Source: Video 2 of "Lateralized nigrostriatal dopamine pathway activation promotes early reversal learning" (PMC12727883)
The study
The authors record calcium in dopamine axons of the dorsomedial striatum with a head-mounted miniature microscope while freely moving mice do a left/right reversal learning task in an automated T-maze.

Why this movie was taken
It shows an example choice trial from the first session in which the rewarded arm was switched from ipsilateral (left) to contralateral (right), relative to the imaged left hemisphere. DAT-Cre (Slc6a3-IRES-Cre) mouse with axon-GCaMP6s expressed in substantia nigra dopamine neurons. Left panel: ΔF/F movie through a GRIN lens (grey, brighter when calcium rises); the authors average the field as one bulk signal and do not resolve single axons. Right panel: synchronized behaviour video of the maze, sides labelled Ipsilateral and Contralateral. Acquired at 20 Hz, playback 1.5× real time; some frames are repeats. No clock or scale bar is visible in the frames shown.

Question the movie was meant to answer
How, if at all, does dopamine axon fluorescence change in relation to the mouse's behaviour during the trial?

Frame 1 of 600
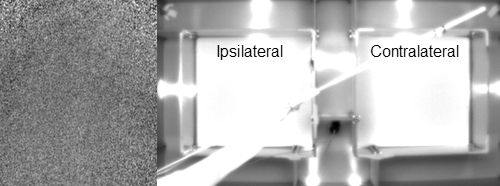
Dopamine neurons of the substantia nigra send long, highly branched axons into the dorsomedial striatum, where released dopamine modulates striatal neurons that help select actions and update their value. Spikes arriving along these axons open calcium channels, and axon-GCaMP6s reports the calcium as brighter fluorescence; local acetylcholine can also depolarize the axons and make them spike (PMC12724510), so the signal reflects axonal calcium rather than dopamine release itself. The sensor decays slowly, over roughly a second, so closely spaced bursts will blend together.

In other work, such axons respond to unexpected reward, to reward-predicting cues and, in dorsomedial striatum, to contralateral movement (PMC7771962, PMC6464606). The reversal helps separate these influences: the mouse had been rewarded on the left, ipsilateral to the imaged hemisphere, and the right arm now pays. Its old expectation and the new outcome should conflict, although turn direction and reward still coincide within any single trial.

At this moment the mouse is in the central stem, facing what is probably a closed gate, and has not entered either arm. The axon field is an even mid-grey with only fine, unstructured noise, so no part of the population stands out. One frame cannot say whether this level is rest or the flank of a transient; it serves only as a reference for what follows.

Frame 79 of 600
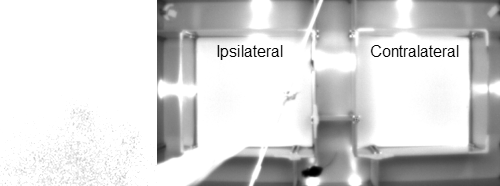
The dopamine axons fall quiet, then activate strongly as the mouse turns away from the closed gate. While it waits there, axonal signal fluctuates for about a second and sinks beneath the display floor for about 0.7 s. As the mouse begins a tight pivot, the whole field climbs from that floor to saturation in about 0.3 s, and stays high as it walks back down the stem. The signal then falls below its starting level as the mouse swings across the stem's end, and rises to saturation again as it reaches the mouth of the ipsilateral corridor.

Both the pivot and the later swing are rightward, contraversive turns, yet calcium rises with one and falls with the other, so turning to that side does not by itself set the signal. The last rise begins about 0.1 s before a gate at the corridor mouth visibly opens; its sound, the approach or an expectation of the task could each add drive.

The field darkens and brightens gradually around the black period, so this is a real low in the displayed signal, though the clipped display hides its depth. Head motion or focus shifts may contribute to the steep changes. No reward delivery is visible, so reward cannot yet be credited.

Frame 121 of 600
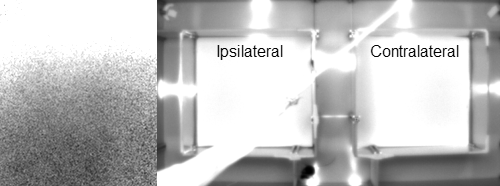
The dopamine axons hold high calcium, lose part of it, briefly rebound, then begin to fall again while the mouse lingers at the mouth of the ipsilateral corridor. Fluorescence saturates the field for about 1.4 s while the mouse stays almost in place. It starts to drop in the lower field as the mouse, having swung its head toward the stem wall, swings it back; within about 0.2 s it rebounds over much of that loss, then declines once more. The upper field stays bright throughout.

Because the mouse is hardly travelling, running speed cannot explain the plateau. Slow sensor decay after the entry burst could carry some of it, but further firing, from small turns or expectation, is also possible.

The stem gate starts to move about 0.25 s after the first fall begins, so it did not trigger that fall. The rebound, however, comes while the gate is moving, and the second fall follows it, so the gate's sound or sight may have briefly excited the axons. No outcome or licking is visible, so a pause for missing reward is only a guess. The uneven fading might reflect axons in different places, but head motion tilting the focus could also cause it.

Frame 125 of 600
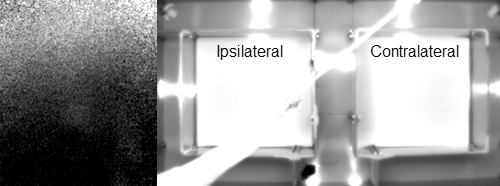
The dopamine axon signal keeps collapsing across the whole field: the saturated upper part drops to grey, while the lower part passes below its mid-grey starting level into black. The whole gradient darkens together, so this looks more like one field-wide decline than separate axon groups switching off. The mouse stays at the mouth of the ipsilateral corridor with only a slight change of posture, so the fall does not follow a halt in running.

A dip below baseline could mean that the neurons paused their tonic firing, as dopamine neurons do in other work when expected reward is omitted (PMC7771962), but no outcome is visible here. The visible fall takes about a fifth of a second. That looks fast for axon-GCaMP6s, but the display is clipped at both ends, so a small part of a slower decay could cross it this quickly; a shift in focus may also contribute, and a faint blurred patch emerging from the darkening field fits that. The stem gate's bright edge disappears early in this interval, completing a movement that was already under way when this decline began. The gate opening therefore accompanies the fall and could contribute to it.

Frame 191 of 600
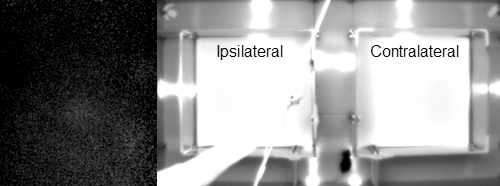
The dopamine axons stay well below their starting calcium level while the mouse waits at the ipsilateral corridor mouth, and show only a faint recovery once it has turned out into the stem. The field sinks beneath the display floor for about 2.2 s. That darkness lasts through most of the turn, a leftward, ipsiversive one; a dim glow appears only as the body is coming round to face up the stem, and it partly fades again. Turning out therefore brings no strong activation, in contrast to the pivot away from the gate earlier, although the floor could hide a small response.

Reduced tonic firing could contribute, but this is long for a dopamine pause. The lower field darkened first and now recovers first, which a simple field-wide dip does not predict; a tilted focus is one explanation.

A bright edge appears behind the mouse at the corridor mouth as the gate there closes, while the stem gate ahead stays open. The trial is probably being set up, which weakens the reward-omission idea, since this precedes the choice. The mouse has had an open stem for over three seconds without running, and the axons have stayed quiet for most of that wait.

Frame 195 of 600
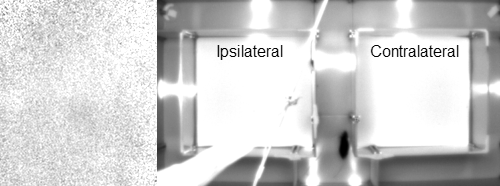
The dopamine axons switch from below-baseline to very high calcium in about a fifth of a second, as the mouse straightens and sets off up the stem toward the choice point. The field already brightens while the mouse has barely advanced; its body then lengthens and moves forward, with the tail trailing behind. This fits a burst recruited as the run starts better than a signal tracking running speed; in other work, dorsal striatal dopamine axons are transiently active at the onset of large movements whether or not reward follows (PMC7771962). The mouse heads nearly straight, before any arm entry or visible outcome, so neither a contraversive turn nor reward is needed, though anticipation of the new trial could add drive.

A strong burst can raise axon-GCaMP6s this fast, but head motion at launch may contribute. The axons probably brighten together: the upper and lower field cross mid-grey within about one frame of each other. The central patch, earlier the least dark, ends among the least bright, as steady background there would predict by diluting ΔF/F in both directions. That does not explain the earlier difference between upper and lower field.

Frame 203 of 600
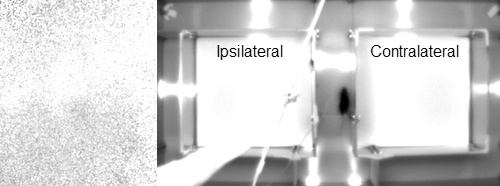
The dopamine axons reach the top of their run-onset rise and begin to come down while the mouse keeps running straight up the stem. Their fluorescence climbs to saturate the whole field, holds there for about 0.3 s as the mouse crosses the line of the open gate, then starts to ease, still far above its starting level. The mouse covers similar ground from frame to frame throughout, so the signal rises, holds and begins to fall at nearly constant speed. This strengthens a burst at run onset over a readout of speed, though crossing the gate could add expectation. The mouse has not turned or reached an arm.

Clipping hides the true peak and how much calcium has already been lost, so the start of the decline cannot be timed exactly.

The lower field dims first and is slightly greyer than the upper, reversing the gradient of the wait. Steady background alone cannot produce that reversal; a tilted focus or differing axons remain possible.

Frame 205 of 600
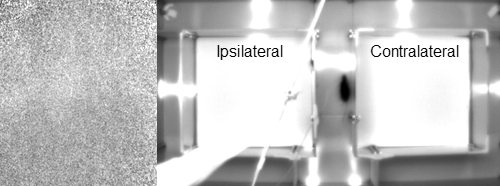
The dopamine axons lose much of their run-onset transient while the mouse is still running, before it reaches the choice point. In about 0.1 s their fluorescence drops from near saturation to a light grey that is still clearly above its starting level. The mouse keeps its pace straight up the stem, now beyond the gate line, so the fall needs no stop, turn or outcome. Firing has probably subsided after a start-related burst. The drop looks quick for axon-GCaMP6s, so head motion or a focus shift may contribute, but because the display is clipped it may show only a narrow slice of a larger, slower decay.

Upper and lower field fall by nearly the same amount, which suits one shared signal rather than separate axon groups. The upper corners carry coarser noise, which suggests dim baseline fluorescence there. A slightly brighter central patch with a faint thin streak also appears, perhaps tissue structure exposed by image movement; it cannot be called an active axon.

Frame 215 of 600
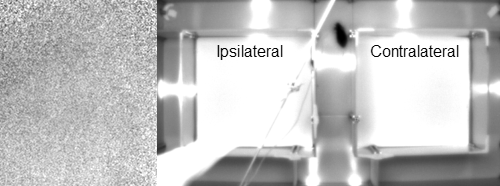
The dopamine axons show no sustained calcium change as the mouse reaches the choice point. Their fluorescence dips, brightens and dips again within about half a second, always staying above its starting level, while the mouse keeps running. The body is about as long at the dimmest moment as at the brightest, so the swings do not clearly follow the stride. They could be small bursts on a decaying signal, or brain movement against the lens; axon-GCaMP6s decays slowly, but the clipped display enlarges small changes, so their speed does not decide between these. This leaves equally abrupt changes at run onset uncertain as timing marks, although that larger saturating rise may still contain a burst.

Upper and lower field swing by similar amounts, so the change is shared across the field.

Near the stem's top the mouse angles slightly leftward, toward the formerly rewarded, ipsilateral side. It has not committed to an arm, so this may be only steering or a first lean toward its old choice. Neither approaching the choice point nor this lean brings a clear population response so far.

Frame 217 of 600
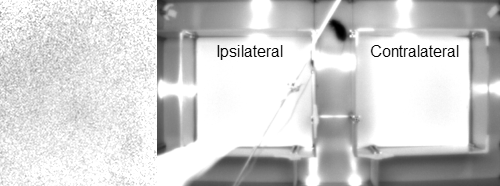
The dopamine axons may be starting a new calcium rise as the mouse bends leftward at the choice point. Within about 0.1 s the field climbs from light grey to near saturation, while the mouse's head and front body curve toward the formerly rewarded, ipsilateral side. The bend deepens the earlier lean, but the mouse stays in the choice area and has not entered an arm, so it could be steering, looking that way or the start of a turn; an old choice persisting after the reversal is only a guess.

The field is slightly brighter before the body bends most, so a burst could accompany orienting or the decision. Because the bend is ipsiversive and no outcome has occurred, neither contraversive movement nor reward is needed. The stem gate's edge lights up behind the mouse in the same frames as the rise, probably as it closes, so its sound or vibration could contribute.

The rise is only a little larger than the preceding swings, and head rotation could shift the image too. Only persistence would favour calcium. The central patch again brightens least, as steady background there would predict.

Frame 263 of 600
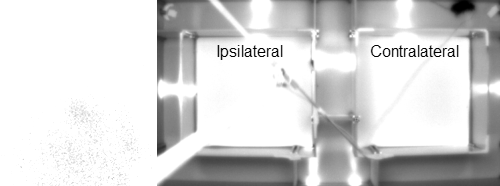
The dopamine axons enter a sustained high-calcium state as the mouse chooses the newly rewarded, contralateral arm. The rise during the leftward bend first sags a little, so it did not persist by itself; then, within about 0.1 s, fluorescence saturates the whole field as the mouse straightens and its body swings toward the right. The field stays saturated for about 1.9 s while the mouse turns into the arm and runs along it. That persistence favours axonal calcium, probably repeated or prolonged firing blurred by slow sensor decay.

The step to saturation coincides with the change from leftward to rightward orientation, so a contraversive movement or the commitment to this arm could drive it, as dorsomedial dopamine axons do for contralateral choices in other work (PMC6464606, PMC8387116). Clipping hides any further increase during the turn itself. The mouse pauses or slows markedly before the arm's outer corner while the field stays saturated; since sensor decay and clipping would delay any visible fall, this does not rule out a link to speed. Anticipation remains possible; no reward delivery is visible.

Only the central patch and lower field now ease slightly, as expected if the least responsive regions drop below the display ceiling first.

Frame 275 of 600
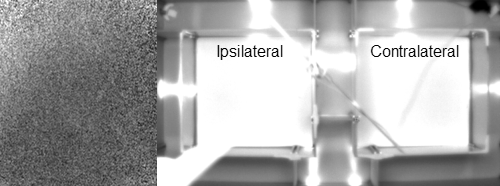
The dopamine axons come out of their sustained high-calcium state as the mouse covers the last short distance to the outer corner of the newly rewarded, contralateral arm. Their fluorescence falls continuously over roughly half a second, from near saturation to below its starting level in the lower field; the upper left fades last. The mouse stops near the end of this fall, with its snout just reaching a bright fixture in the corner, possibly the reward port. Most of the fall therefore precedes contact with the fixture, and no delivery or licking is visible, so it cannot be tied to an outcome.

Firing has probably subsided, with stored calcium now clearing. This smooth decline suits axon-GCaMP6s, though ending below the start could also involve a pause in tonic firing or a focus shift.

Firing could have dropped when the mouse slowed, with sensor decay and clipping delaying the visible fall. The completed contraversive turn, or fading anticipation, would also fit.

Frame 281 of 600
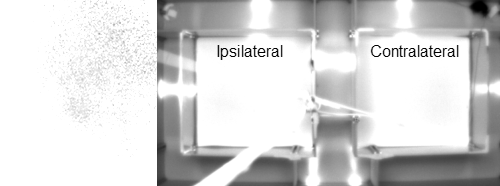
The dopamine axons begin a second strong calcium rise after the mouse has reached the outer corner of the newly rewarded, contralateral arm. Fluorescence bottoms out briefly, then climbs without reversing to saturate most of the field, all within about 0.3 s. The visible part of the body stays in place, so neither running nor a body-scale contraversive turn drives this rise.

Its timing after arrival makes an outcome-related burst plausible. In other work, unexpected reward strongly excites dopamine neurons, and a payoff here would contradict the old left-arm expectation. Delivery and licking cannot be seen, however, so a reward cue or small head movements remain possible.

The tether starts swinging across the maze before the field brightens and could tug the head, although the smooth, one-way climb suits calcium better than jitter. The centre and upper right lag, consistent with diluted or weaker responses there. The preceding fall now looks like a short gap between two activations, rather than the end of the trial's response.

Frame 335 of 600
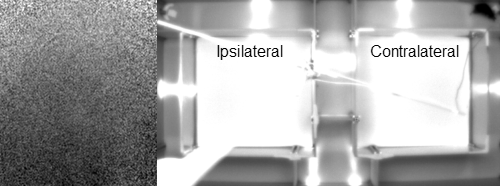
The dopamine axons hold their second activation for about two seconds at the outer corner of the newly rewarded, contralateral arm, with a sag and a renewed peak, then lose it. Their fluorescence saturates the whole field for over a second, eases to light grey, climbs back to whole-field saturation, and only then falls steeply, within about half a second, to below its starting level across much of the field.

The mouse never leaves the corner, so continued running cannot maintain the signal. It does move there: with the field saturated it pivots rightward until its body covers the bright corner fixture, the sag begins near the end of that pivot, and the renewed peak comes as it backs off and swings partly round again. Body turns may thus shape the second half of the plateau, but the first part came while the body was nearly in place. Collecting an unexpected reward would fit the whole, but delivery and licking remain invisible, so this is still a guess.

The tether boom swings widely throughout and lies in similar positions before and after the steep fall, which weakens tugging as its main cause. The mouse's outline lengthens around that fall, so a posture change could have accompanied falling activity or shifted the focus. Ending below the start alone does not demonstrate a dopamine pause.

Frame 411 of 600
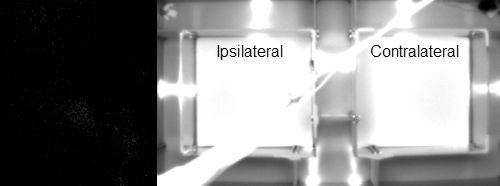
The dopamine axons settle into a low-calcium state for nearly four seconds while the mouse stays at the outer corner of the newly rewarded, contralateral arm. Fluorescence falls below its starting level across the whole field, recovers only to a dim glow, then drops again, at times below the display floor. No new activation like the previous two is seen. If reward arrived, the strong response did not last through the stay, which would suit a signal marking the outcome more than continued consumption, but eating and licking cannot be seen.

The same darkness came during the earlier wait at the ipsilateral corridor, so quiet axons in a mouse staying in place may explain both. Staying put is not sufficient, because the last plateau also occurred here.

This is too long for a typical dopamine pause. The ΔF/F baseline may include active periods, so my starting level need not represent rest. The tether returns to similar positions at different brightness, so its position does not set the signal, though focus shifts may still add to the dips. The central patch generally fades least, as steady background predicts.

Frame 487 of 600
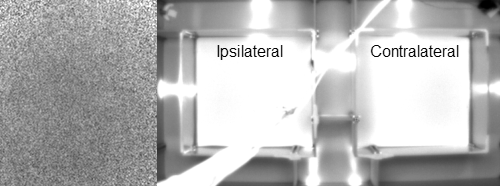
The dopamine axons leave their long low-calcium state with a new rise while the mouse stays at the outer corner of the newly rewarded, contralateral arm. For about three seconds their fluorescence wavers between a dim glow and the display floor; then, within roughly 0.6 s, the whole field climbs from near black to somewhat above its starting level.

The mouse's body is almost motionless through both the dim period and the rise, so neither locomotion nor a body turn accompanies this activation. The thin dark line that shifts over the arm and island is the recording cable hanging from the swinging boom, not the tail, and it says nothing about posture. Similar boom positions occurred at an earlier, dim moment, so the tether does not readily explain the rise, though head movements too small to see could contribute.

The axons might be responding to something at the corner, such as another outcome-related event, or activating before a departure that has not come; both are guesses. The upper edges brighten most and the centre least, as dim baseline and central background predict.

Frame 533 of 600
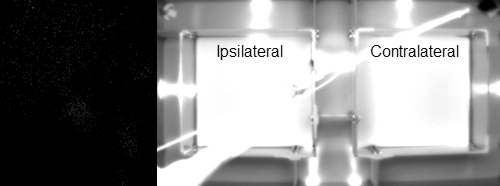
The dopamine axons lose the modest calcium rise and return to a low state, while the mouse stays at the outer corner of the newly rewarded, contralateral arm. Fluorescence dips and recovers around its starting level for about half a second, fades gradually over more than another second, then, after a small rebound, drops to the display floor within roughly 0.4 s. The gradual part suits subsiding firing and slow sensor decay; the final plunge could include a focus shift.

The mouse's body remains almost motionless from the rise to the final fall, with only the overhead boom and its cable swinging. The whole transient therefore comes and goes without visible locomotion or turning, which argues that body movement is not required for moderate axonal activation here, although licking, chewing or small head movements cannot be seen. The guess that the axons were activating before a departure is weakened, since the mouse has not left.

The tether lies almost identically at a mid-grey moment and at the final black one, so its position does not explain the fall. The central patch again fades last.

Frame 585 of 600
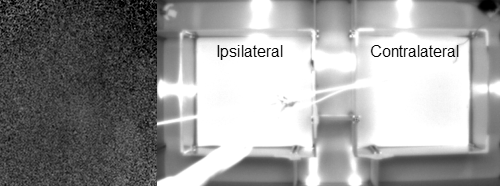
The dopamine axons stay mostly quiet for another two seconds, then begin a modest recovery while the mouse remains at the outer corner of the newly rewarded, contralateral arm. A weak glow appears and fades early, too small to call an activation. Near the end, fluorescence climbs over less than a second from the display floor to a dim grey, still below its starting level, so any increase in firing is small beside the two saturating responses.

The mouse's body stays almost motionless throughout, as it did during the previous modest rise and fall, so the recovery again has no visible locomotion or turn behind it. The cable and the boom it hangs from swing past before the recovery, allowing a small tug and a focus shift, yet they hardly move while most of the brightening occurs. Preparation to depart, or small unseen movements such as licking, remain only guesses.

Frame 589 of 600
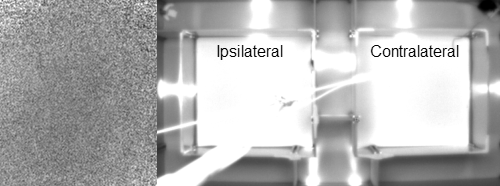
The dopamine axons extend their modest recovery into a larger rise while the mouse holds still at the outer corner of the contralateral arm. Fluorescence climbs step by step, without reversing, from dim grey to somewhat above its starting level in about 0.2 s, so the recovery just before looks like the foot of this rise.

The mouse's body does not visibly turn or advance as the field brightens, so no movement onset of the kind seen at the earlier run accompanies it. A short burst linked to something at the corner, or to preparing a movement, would fit, but neither departure nor a reward event can be seen.

The boom drifts steadily and draws its cable along the edge of the arm, so a small tug on the head could contribute; persistence would favour calcium. The upper field goes from darkest to brightest and the centre lags, again consistent with dim baseline and central background rather than separate axon groups.

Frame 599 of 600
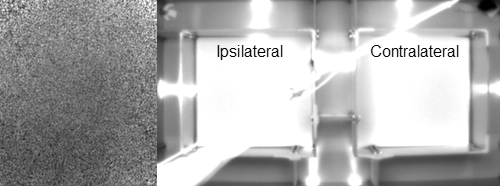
The dopamine axons hold most of the latest rise for a short time and then let it sag. Their fluorescence wavers near its new level for about a quarter of a second, with a brief upper-field brightening, then declines modestly over another quarter second to about its starting level; the upper field stays brighter than the rest. The mouse's body is still at the contralateral corner and barely moves, so the activation neither follows nor leads to a visible departure before the recording ends.

The boom swings over the contralateral arm as the sag begins, so a slight tug or focus shift could contribute. The decline is small enough for subsiding firing and ordinary sensor decay, and a short burst remains plausible.

Across the trial, the most sustained axonal activity spans the choice and run, then the period after arrival. The second fits an unexpected reward, but unseen delivery and a single trial cannot separate reward from movement or expectation.

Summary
Substantia nigra dopamine neurons send branched axons into dorsomedial striatum, where dopamine modulates action selection and value learning. Axon-GCaMP6s reports their bulk calcium, not dopamine release. Times are approximate real time, from frame number at 20 Hz.

Before the run (0–9.5 s), the axons went quiet at the closed gate, brightened to saturation as the mouse pivoted away and again as it reached the ipsilateral corridor mouth, then fell below the display floor while it waited there. At about 9.6 s they brightened abruptly as it set off up the stem, and by 10.2 s had eased to a light grey, still above the starting level, while it was running. After a slight leftward bend, calcium saturated the field from 11.2 s, as the mouse swung right, and stayed saturated while it ran along the newly rewarded contralateral arm (to 13.1 s). It dipped at 13.7 s as the mouse stopped at the corner, saturated again by 14.1 s, sagged and peaked once more at 16.1 s, and was below its starting level by 16.7 s. The axons then stayed mostly low while the mouse sat almost motionless at the corner, with modest rises near 24–25 and 29 s.

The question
Dopamine axon fluorescence changed strongly with the phase of the trial. It rose at run onset (frames 191–197), was saturated from the rightward swing through the contralateral run (225–263), dipped on arrival at the corner (275), was high again after arrival (281–325) and was low during most of the stay (335–585). Neither running speed nor contraversive turning alone accounts for this: the signal fell during steady running (202–206), two earlier rightward turns went with a rise and a fall (35–66), and the second activation began with the body in place.

The paper's companion movie, an incorrect ipsilateral choice, makes a useful comparison. There too the axons are saturated before and during the stem run, but the signal collapses along the unrewarded arm and no saturating plateau follows arrival at its corner. The sustained signal along the arm and after arrival is thus seen only in the contralateral, correct trial of this pair.

The movie answers the question partly. It shows the timing clearly, but single trials with no visible reward, a clipped display and possible motion artefact cannot separate reward, choice side, expectation and movement.

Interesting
The axons showed two sustained activations split by a short dip (225–325). The first could reflect the contralateral choice, turning or anticipation, and the second an unexpected reward, though body turns in the corner overlap its later part. In other work dorsomedial axons signal contralateral and rewarded choices (PMC6464606, PMC8387116); one study saw no prominent reward response there (PMC8387116), while another reports reward feedback signals (PMC7771962). I am fairly sure of the two activations, but unsure of their causes. Delaying or omitting reward, with logged licks, should shift or abolish only an outcome peak.

The mouse bent slightly left before choosing right. A partial rise came during that bend, as the stem gate closed, and sagged; full saturation came only as the body swung right (215–225). The old choice may have competed with the new one, but my confidence is low, since the bend may be steering and the gate may have contributed. Head tracking across many reversal trials could test whether such bends predict the signal or the choice.

The axons stayed low for seconds during waiting at both the ipsilateral corridor and the contralateral corner (137–182, 345–475). Immobility is not the whole explanation: the axons were saturated for over a second and a half while the mouse lingered at the same corridor mouth (72–107), and modest rises came late in a nearly motionless mouse (475–500, 585–595). Those rises also show that large body movements are not needed to change the signal. My confidence is moderate to low, as baseline choice, focus shift and unseen licking could contribute. A calcium-insensitive control channel and electrophysiology would separate these, and a dopamine sensor would show whether release also falls.

